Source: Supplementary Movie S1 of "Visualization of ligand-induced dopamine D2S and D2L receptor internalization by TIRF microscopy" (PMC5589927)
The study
The authors use total internal reflection fluorescence (TIRF) microscopy, which lights only about the 100 nm of the cell nearest the glass, with fluorescent ligands to study the short (D2S) and long (D2L) isoforms of the dopamine D2 receptor in living CHO cells, comparing antagonists with agonists.

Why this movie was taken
It is the antagonist recording for D2S; a matching recording was made with a fluorescent agonist. A single CHO cell stably expressing human D2S was incubated with the Cy3B-conjugated antagonist 1b (10 nM, 1 h, 37 °C), washed and imaged live at about 24 °C with 561 nm excitation. The greyscale signal is Cy3B, so it reports the ligand; the receptor itself carries no fluorescent tag. One panel, first 100 frames, 50 ms exposure, 19.32 frames per second (about 0.052 s apart), with the clock printed at top left running from 0.000 to 5.148 s. The scale bar is probably 10 µm, as in the matching figure, but its length is not stated for this movie.

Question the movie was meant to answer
How is the antagonist-labelled receptor signal distributed at the cell's lower membrane, and how does it behave over a few seconds?

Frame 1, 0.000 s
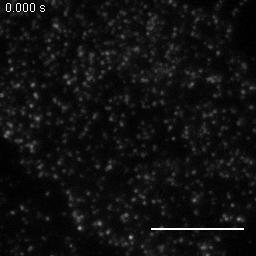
The system is the lower plasma membrane of a CHO cell carrying human D2S, a seven-helix receptor that normally answers dopamine by activating Gi/o proteins, which lower cAMP production. Agonist-bound D2 receptors can also recruit arrestin and be internalised. An antagonist occupies the dopamine site without triggering that signalling, so this cell should show occupied receptors largely at rest. Cy3B reports the ligand, so unoccupied receptors are invisible, and the TIRF field admits only the membrane and the shallow cytoplasm beneath it. The coming seconds test whether labelled receptors diffuse, pause, associate or disappear, for comparison with the agonist.

At the start, the antagonist marks many separate, near diffraction-limited puncta over the whole cell footprint, as expected for receptors dispersed in the membrane rather than gathered into a few large patches. The puncta differ in brightness, and several brighter ones lie along the cell's edge. These could be dimers, small clusters, ligand in shallow endosomes, or simply unresolved neighbours, since labelling is dense. Darker gaps may hold fewer occupied receptors or membrane lifted from the glass. The sparse spots beyond the margin are probably ligand stuck to the glass or a neighbouring cell's membrane, a reminder that not every punctum must be a receptor. One frame cannot reveal mobility.

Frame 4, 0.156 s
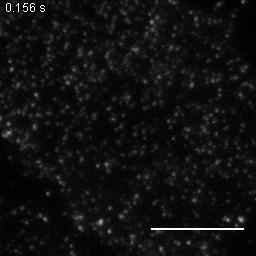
Antagonist-occupied D2S is already being redistributed within the membrane on this timescale. In about 0.16 s, the cell outline and broad density of puncta hold steady while the fine pattern rearranges. Many puncta shift by about their own width or less, and close groups near the lower margin change shape, as expected if individual receptors jostle independently by lateral diffusion. A sweep of the whole membrane or stage drift would move everything together.

Mobility is not uniform: a pair of puncta near the left side and two brighter ones at lower right stay nearly in place. These receptors may be slowed by the cortical actin meshwork, held in small assemblies or lying in shallow endosomes. One bright punctum at the lower margin brightens, then dims, but overlap, Cy3B fluctuation or movement in depth could each explain that. Beyond the margin, one spot stays fixed, consistent with ligand on glass, whereas another shifts slightly and gains a neighbour, leaving a second cell's membrane plausible. Crowding prevents secure identification of individual molecules or dimers.

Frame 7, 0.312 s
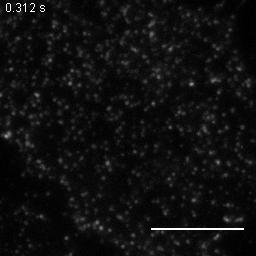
Antagonist-occupied D2S keeps mixing laterally, and some bright puncta prove to be short-lived meetings rather than fixed clusters. At the lower margin, one of the brightest puncta holds together for about 0.05 s, then stretches and resolves into several dimmer spots. That fits a few labelled receptors separating, which favours overlap as the source of its brightness, although it cannot distinguish a dissociating dimer from unbound neighbours drifting apart. In the upper right, by contrast, a loose group draws into a brighter streak.

Other puncta persist, including one toward the cell's lower left interior and a cluster on the left edge, so slower or confined receptors probably coexist with mobile ones. The lower-right pair is less static than it seemed: one member has elongated.

Beyond the margin, the fixed spot dims abruptly without moving, consistent with glass-bound ligand losing a Cy3B by bleaching or dark-state entry. Overall receptor density holds, with no sign of internalisation.

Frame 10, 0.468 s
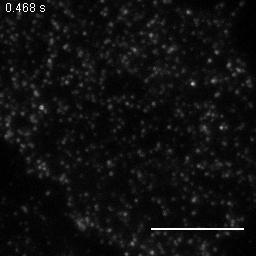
Antagonist-occupied D2S keeps exchanging between brighter gatherings and dispersed puncta, and the supposedly slow assemblies prove temporary too. The cluster on the left edge stays compact for about 0.05 s, then fades and spreads into dimmer signal, and the lower-right pair breaks up into several faint puncta. This corrects my reading of both as confined: they were probably loose gatherings lasting a few tenths of a second. A punctum in the right interior does stay almost in place, so some receptors, or a vesicle carrying them, may still be held.

A new bright punctum appears abruptly inside the left part of the cell, between 0.364 and 0.416 s, and stays put. It is about five times as bright as a typical punctum and no comparably bright neighbour approaches it, so convergence of dim receptors within one frame is unlikely. A vesicle entering the evanescent field, a clump of ligand landing there, or several Cy3B dyes leaving a dark state together are all possible. It does not spread within the next frame, so secretion into the membrane is not shown.

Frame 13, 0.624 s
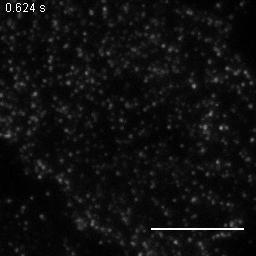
The bright punctum that appeared in the left interior is gone by 0.520 s, so it lasted only about 0.1 s. It leaves no spreading halo, which argues against a vesicle releasing labelled receptor into the membrane. A punctum nearby brightens as it goes, but that one was already present, and a jump of about 1.6 µm (if the bar is 10 µm) in 0.05 s would be far too fast: D2 receptors in CHO cells diffuse at about 0.1 µm²/s at 37 °C (PMC5913388), or roughly 0.15 µm per frame. A clump of ligand briefly touching down probably fits best. Several Cy3B dyes switching together remains possible, but chance overlap of ordinary receptors is unlikely at that brightness.

Antagonist-occupied D2S keeps regrouping elsewhere. Signal regathers at the left edge for about 0.1 s, then flattens into a streak along the margin, and a group on the lower-left margin tightens and loosens again. Such recurrence may reflect locally dense or folded membrane rather than stable receptor complexes.

In the right interior, one bright punctum dims and gains faint neighbours, while another holds its place, so slow or confined receptors probably persist alongside mobile ones. The labelled pool has dimmed by about a tenth since the start without any change in outline, as Cy3B bleaching would produce.

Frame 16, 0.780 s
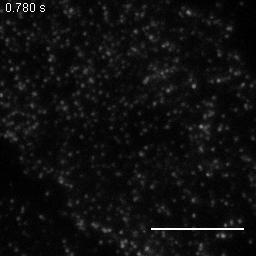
Antagonist-occupied D2S still divides into mobile and held populations, and the contrast is now clearer in the right part of the cell. One bright punctum there keeps its position and much of its brightness throughout this 0.16 s, while dimmer signal beside it shifts and fades. The stage and membrane are therefore steady, and the surrounding rearrangement is local. Those held receptors may be tethered to cortical actin, sit in a clathrin-coated pit or ride in a docked vesicle; nothing here shows internalisation.

Nearby, a diffuse patch gains a bright punctum at its inner end by 0.728 s, which then stretches and dims as signal links up into a streak. A short row of three puncta brightens together, then two of them fade within 0.05 s. Lateral encounters and separations can explain both, though Cy3B fluctuation may contribute to the abrupt losses. A bright side-by-side pair dims but partly returns, so momentary dimming need not mean that receptors have left.

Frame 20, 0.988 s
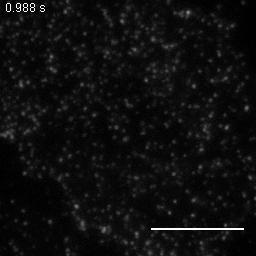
Antagonist-occupied D2S is again both held and mobile, and the two behaviours now separate more clearly in the right interior. One bright punctum stays in place through all five frames, dimming slightly, so those receptors remain confined for at least 0.2 s. Just below it, a brighter punctum peaks at 0.832 s, smears into a short streak by 0.884 to 0.936 s, and breaks into faint spots by 0.988 s. That loss through spreading fits receptors diffusing apart better than bleaching, which would fade it without a change in shape.

The reverse occurs near the right edge, where an elongated patch condenses by 0.884 s into a compact punctum lasting about 0.1 s. The diffuse streak further inward breaks up by 0.832 s, while the punctum at its inner end persists, so held receptors can sit among mobile ones.

A brief, isolated flash at 0.832 s vanishes within a frame without a halo, probably Cy3B switching or fleeting ligand contact. There is still no sign of internalisation.

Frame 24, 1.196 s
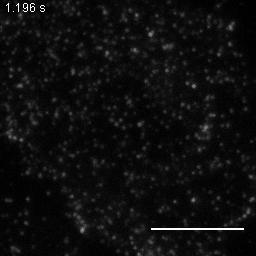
Antagonist-occupied D2S shows steady confinement and partial loss side by side in the right interior. One bright punctum holds its position in all five frames and ends no dimmer than it began. From 1.092 s a faint neighbour sits about 0.7 µm away (if the bar is 10 µm), but the two do not merge. That site probably holds a tethered receptor, a small group or a docked vesicle.

A second punctum, further inward, brightens at 1.040 s and stays put until 1.144 s, then loses about half its brightness in one frame. A weaker, stretched signal remains at the same place at 1.196 s, so the site is not emptied. One of several receptors there may have left, or one Cy3B may have bleached or switched off. A third peaks at 1.092 to 1.144 s and then splits into a dim short pair, as expected if overlapping receptors part. Bleaching or Cy3B switching could still explain part of either loss.

Labelled receptors also form a row along the lower-right margin by 1.144 s, clearer at 1.196 s, perhaps where the membrane edge folds or newly touches the glass. Interior Cy3B signal has fallen about 15% since the start, which fits gradual bleaching.

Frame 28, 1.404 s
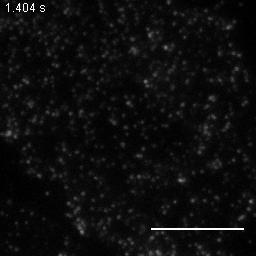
The antagonist-occupied site that held its place in the right interior now goes dark. Its punctum stays bright to 1.248 s, dims in place at 1.300 s and is gone by 1.352 s, while its faint neighbour about 0.7 µm away remains. With no spreading or visible departure, Cy3B bleaching or dark-state entry fits best, so the confinement may have outlasted the signal. Ligand dissociation or a vesicle leaving the evanescent field also remains possible, so this is not evidence of internalisation.

Elsewhere, antagonist-occupied D2S regroups by apparent lateral movement. In the upper interior, one bright punctum elongates at 1.352 s and then loosens into dimmer signal, while a nearby elongated patch blurs and condenses into a compact punctum. The dense group further right also thins after 1.248 s, and the lower-right marginal row breaks up, so neither is a fixed assembly. Signal regathers at the left edge, supporting a recurrent feature of membrane there. A bright punctum appears abruptly in the lower right interior at 1.404 s; its origin is unresolved.

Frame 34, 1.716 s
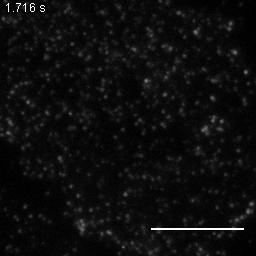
Antagonist-occupied D2S is confined at some sites for at least 0.3 s while receptors between them keep mixing. Near the cell centre, one punctum keeps its position in every frame while faint signal beside it rearranges, and another in the right interior dims around 1.508 to 1.560 s and recovers almost in place. Cortical actin tethering, a coated pit or a docked vesicle could hold either.

Just below the second, a loose group condenses into a brighter, compact patch by 1.664 s. The elongated patch beside it tightens at 1.560 s, breaks up, then resolves into separate puncta by 1.716 s, as expected for receptors meeting and parting. The abrupt lower-right punctum dims, reappears about 0.6 µm away (if the bar is 10 µm) at 1.508 s and is lost by 1.612 s; whether it is the same molecule is unclear.

The lower-right marginal row re-forms, so my reading of it as a passing assembly needs correcting: the membrane edge there probably persists while its receptors exchange. Interior Cy3B signal is now more than a fifth below its starting level, probably through bleaching, and no internalisation is evident.

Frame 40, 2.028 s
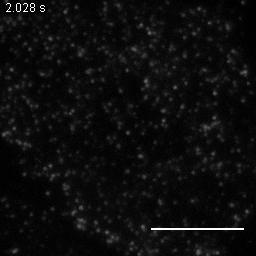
Antagonist-occupied D2S shows both long-lived and passing local enrichment along the lower-left edge. The dense group on that margin survives all seven frames, about 0.3 s, while its inner puncta keep rearranging and one part briefly brightens around 1.924 s. Receptors therefore probably move within a lasting site, such as folded or closely attached membrane, rather than forming one rigid complex.

Nearby in the lower interior, one punctum strengthens by 1.820 s and holds its place to 2.028 s. A second stays put over the same period, peaking around 1.872 to 1.924 s before dimming, which fits confinement with fluctuating Cy3B or receptor number. The short row beside it is clearest at 1.768 to 1.820 s and largely lost by the end. Receptors may have followed a cytoskeletal boundary, but chance alignment is equally possible.

A marginal punctum brightens for just one frame at 1.768 s, so overlap or Cy3B fluctuation suffices. The lower-right row thins again. Interior Cy3B signal is about a quarter below its starting level, as bleaching would produce, with no sign of internalisation.

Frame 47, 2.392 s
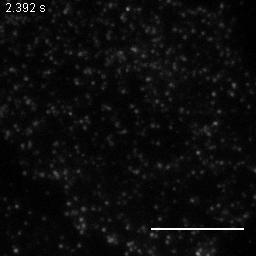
Antagonist-occupied D2S rearranges along a stable lower-left cell edge. At the corner of that edge, a compact, uneven punctum lengthens by 2.132 s and resolves by 2.184 s into a short chain of dimmer puncta, still present at 2.392 s. This fits labelled receptors parting and spreading along the margin, perhaps guided by a membrane fold or cortical actin. Further up the edge, a streak breaks up and separate puncta emerge. Just inside the corner, one punctum holds its place from 2.132 s, broadening at the end as neighbours fill out a row. Another at that row's outer end is lost at 2.184 s and regained in place by 2.340 s, so confinement with Cy3B switching, or exchange at a favoured site, is possible.

Outside the cell, several spots keep fixed positions while brightening or vanishing; one gains a separate neighbour only at 2.184 s. That favours glass-bound ligand over mobile receptors in a second cell here. No internalisation is evident.

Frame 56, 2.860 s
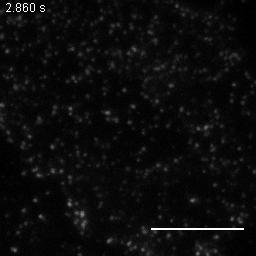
Antagonist-occupied D2S keeps exchanging within lasting enriched sites along the lower-left edge. At the corner, labelled receptors gather into a compact punctum by 2.548 s, broaden into two blurred patches by 2.600 s, then resolve into separate puncta that fill out the margin again by 2.808 s, so the site outlives each arrangement. Further down the edge, one bright punctum condenses within the dense group by 2.600 s, and the group as a whole is brightest at 2.860 s, about a quarter above its level at 2.392 s. Because signal elsewhere in the cell falls meanwhile, receptors probably gathered there or the membrane moved closer to the glass. A punctum beside it holds its place throughout.

Another punctum in the lower right interior also stays put for the full 0.47 s, consistent with tethering or a docked vesicle. In the right interior, a bright pair at 2.496 to 2.548 s fades by 2.704 s, through separation or Cy3B loss.

Beyond the margin, one spot stays fixed as it dims. A new punctum appears at 2.600 s about 0.5 µm (if the bar is 10 µm) from an older one that is still visible, so that is not a single spot moving, whereas another spot wanders about 0.4 µm by 2.756 s. My reading of these as glass-bound ligand was therefore too general: some may be mobile receptors on a second cell. Interior Cy3B signal is about a third below its starting level, probably through bleaching.

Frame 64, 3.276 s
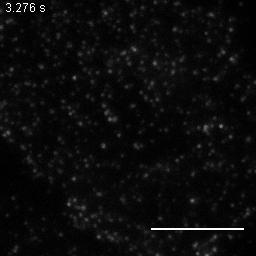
Antagonist-occupied D2S disperses from the dense group on the lower-left margin, without the whole site vanishing. The group is tightest and brightest around 2.912 s, loosens by 3.016 s, then resolves into separate, dimmer puncta that extend inward by 3.224 to 3.276 s. Its core loses about a quarter of its signal while the wider margin around it loses only about 5%, so redistribution explains the loosening better than bleaching. A spread of 2 µm or more (if the bar is 10 µm) in under 0.4 s is still too far for diffusion alone, since D2 receptors moving at about 0.1 µm²/s (PMC5913388) would cover roughly 0.4 µm. Receptors already nearby, or membrane settling toward the glass, may fill in the inner part. The corner row above it also thins.

Confinement continues elsewhere: the lower-right interior punctum has kept its place since 0.000 s, now nearly 3.3 s, favouring a tether or docked vesicle. An enriched site near the centre rearranges into a chain but stays in place, and below it an elongated patch condenses into a punctum by 3.224 s. Beyond the margin, most spots fade or disappear, leaving their identity open. No internalisation is evident.

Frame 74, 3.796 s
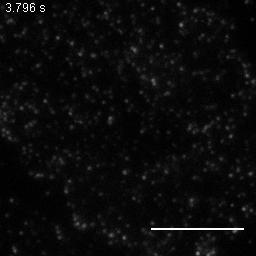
Antagonist-occupied D2S on the lower-left margin regathers only slightly, then becomes arranged along the cell edge. The loosened group draws partly together at 3.380 to 3.432 s, as an open ring of puncta that stays well short of its brightness at 2.912 s. From 3.432 s its upper part thins, and by 3.536 to 3.692 s the labelled receptors form a narrow row following the margin. By 3.796 s the row is broken, with a dense part remaining lower down, and this stretch has lost about a quarter of its signal while the cell interior lost only about 6%. Bleaching alone would not be so local, so receptors moving along the edge or membrane lifting slightly from the glass is more likely. At the corner above, a short streak forms by 3.692 s and persists.

In the lower right interior, the held punctum has now kept its place for about 3.8 s, although it ends dimmer and broader, so its confinement may be loosening. The enriched site in the right interior also endures while its puncta rearrange.

A bright flash inside the lower-left margin at 3.432 s is gone by 3.536 s without a halo, probably Cy3B switching or brief ligand contact. Beyond the edge, two spots brighten and fade in place, favouring glass-bound ligand there. No internalisation is evident.

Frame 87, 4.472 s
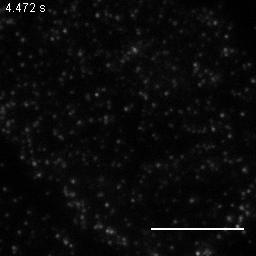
Antagonist-occupied D2S keeps exchanging along the lower-left cell edge, and the richest stretch shifts within that margin. The dense group left at 3.796 s loosens by 4.004 s as a compact knot forms further up the edge. By 4.160 to 4.264 s the signal there is a streak and uneven cluster, which opens into separate puncta by 4.368 s and short rows by 4.472 s. The upper stretch gains about 40% in signal while the lower stretch loses about a tenth. Receptors redistributing along a fold or adherent edge fit this, but small changes in membrane height could also shift the bright zone.

Confinement persists inside the cell. The lower-right held punctum stays in place, now for about 4.5 s, and is compact again by 4.160 s, so my suggestion that its confinement was loosening looks wrong. Another punctum left of centre holds from 4.004 s onward. At the corner, a bright punctum at 4.160 s has largely faded by 4.264 s, consistent with Cy3B switching or chance overlap. Interior Cy3B signal is now about 40% below its starting level, probably through bleaching, with no sign of internalisation.

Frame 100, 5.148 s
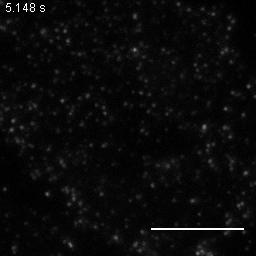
Antagonist-occupied D2S keeps rearranging along the lower-left margin while the margin itself endures. Labelled receptors fill a nearly continuous curved chain there at 4.576 s, which loosens into separate puncta by 4.680 to 4.784 s. At the end the upper stretch is a compact group and the lower stretch sparser. Exchange along a fold or adherent edge still fits, with Cy3B loss possibly contributing.

The held punctum in the lower right interior has now kept its place for the whole 5.148 s, wandering by no more than about 0.3 µm (if the bar is 10 µm), which strengthens the case for a tether or docked vesicle. In the upper interior, a bright site blurs by 4.680 to 4.784 s and is regained in place by 5.044 s, as a favoured membrane site would allow; it too has been occupied since the start. Beyond the margin, a spot brightens without moving, favouring ligand on glass.

Overall, the labelled receptors stay dispersed, mixing laterally among temporary and lasting enriched sites. No internalisation is evident, but 5 s could miss slow uptake.

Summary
D2S is a Gi/o-coupled dopamine receptor; an antagonist occupies its ligand site without activating it, so Cy3B should mark largely resting receptors in the lower membrane. At 0.000 s these appear as many dispersed puncta with some richer stretches along the cell edge. Within 0.156 s the fine pattern has already rearranged inside a steady outline, as lateral diffusion would produce. Many bright puncta proved to be brief gatherings, such as the marginal one that resolved into dimmer spots by 0.312 s. Others lasted: a punctum in the lower right interior keeps its place from 0.000 to 5.148 s. The lower-left margin repeatedly gathered and loosened, notably from 2.912 to 4.576 s.

The labelled pool shrinks throughout. Bright puncta fall by about 40% and interior signal by nearly half over 5.148 s, smoothly and in every part of the interior, with no loss of focus. Bleaching is the likeliest cause, although ligand dissociation or slow uptake is not excluded.

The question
The movie answers partly. The distribution is clear: antagonist-labelled sites are mostly small and dispersed, with local enrichment at edges and a few interior sites (0.000, 0.624 and 2.860 s). Most signal rearranges within tenths of a second (0.000 to 0.312 s), while some sites persist for seconds. Puncta that can be followed for six frames or more give a rough median diffusion coefficient of 0.07 µm²/s (if the bar is 10 µm), with about one in six nearly immobile. That resembles D2 receptors in CHO cells at 37 °C, at 0.10 µm²/s with about 20% immobile (PMC5913388). Crowding biases the estimate. Brief gatherings could include transient dimers, which last about 0.07 s at 37 °C and were reported at about 0.5 s at 24 °C (both in PMC5913388), but overlap, Cy3B fluctuation and ligand on glass prevent dimer fractions or binding lifetimes here. No internalisation is evident, but 5 s is short.

In the matching agonist recording, puncta surround a bright central mass that this cell lacks, and the puncta outside it move about half as fast by the same measure. With one cell per ligand, that is only a hint of a difference.

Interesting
First, the lower-right interior punctum stays put amid mobile neighbours. Its brightness rises and falls about twofold without following the cell's steady loss, and it wanders by up to 0.3 µm, whereas a spot on the glass should stay fixed. It may therefore be a receptor group in a coated pit, a cortical tether or a docked endosome. I am confident of the position, not the cause. Two-colour TIRF with clathrin or endosome markers, and controls blocked with unlabelled antagonist, would test this.

Second, sites in the right and upper interior stay enriched through almost the whole movie, although their puncta rearrange. They could be favoured membrane domains through which receptors exchange. A few other interior puncta are fixed to within about 0.05 µm, one from its sudden appearance at 1.196 s to the end, and may be ligand on the glass beneath the cell. Averaged localisation maps compared with simulated random diffusion, before and after latrunculin, would test actin's role.

Third, the lower-left margin stays enriched while its receptors rearrange. As its dense group loosened from 2.912 to 3.276 s, the surrounding margin kept nearly all its signal, so receptors mainly redistributed. Folded or closely attached membrane could concentrate signal without receptor clustering, which I think is likelier. A membrane dye imaged alongside, with adhesion or membrane-height imaging, would separate the two.

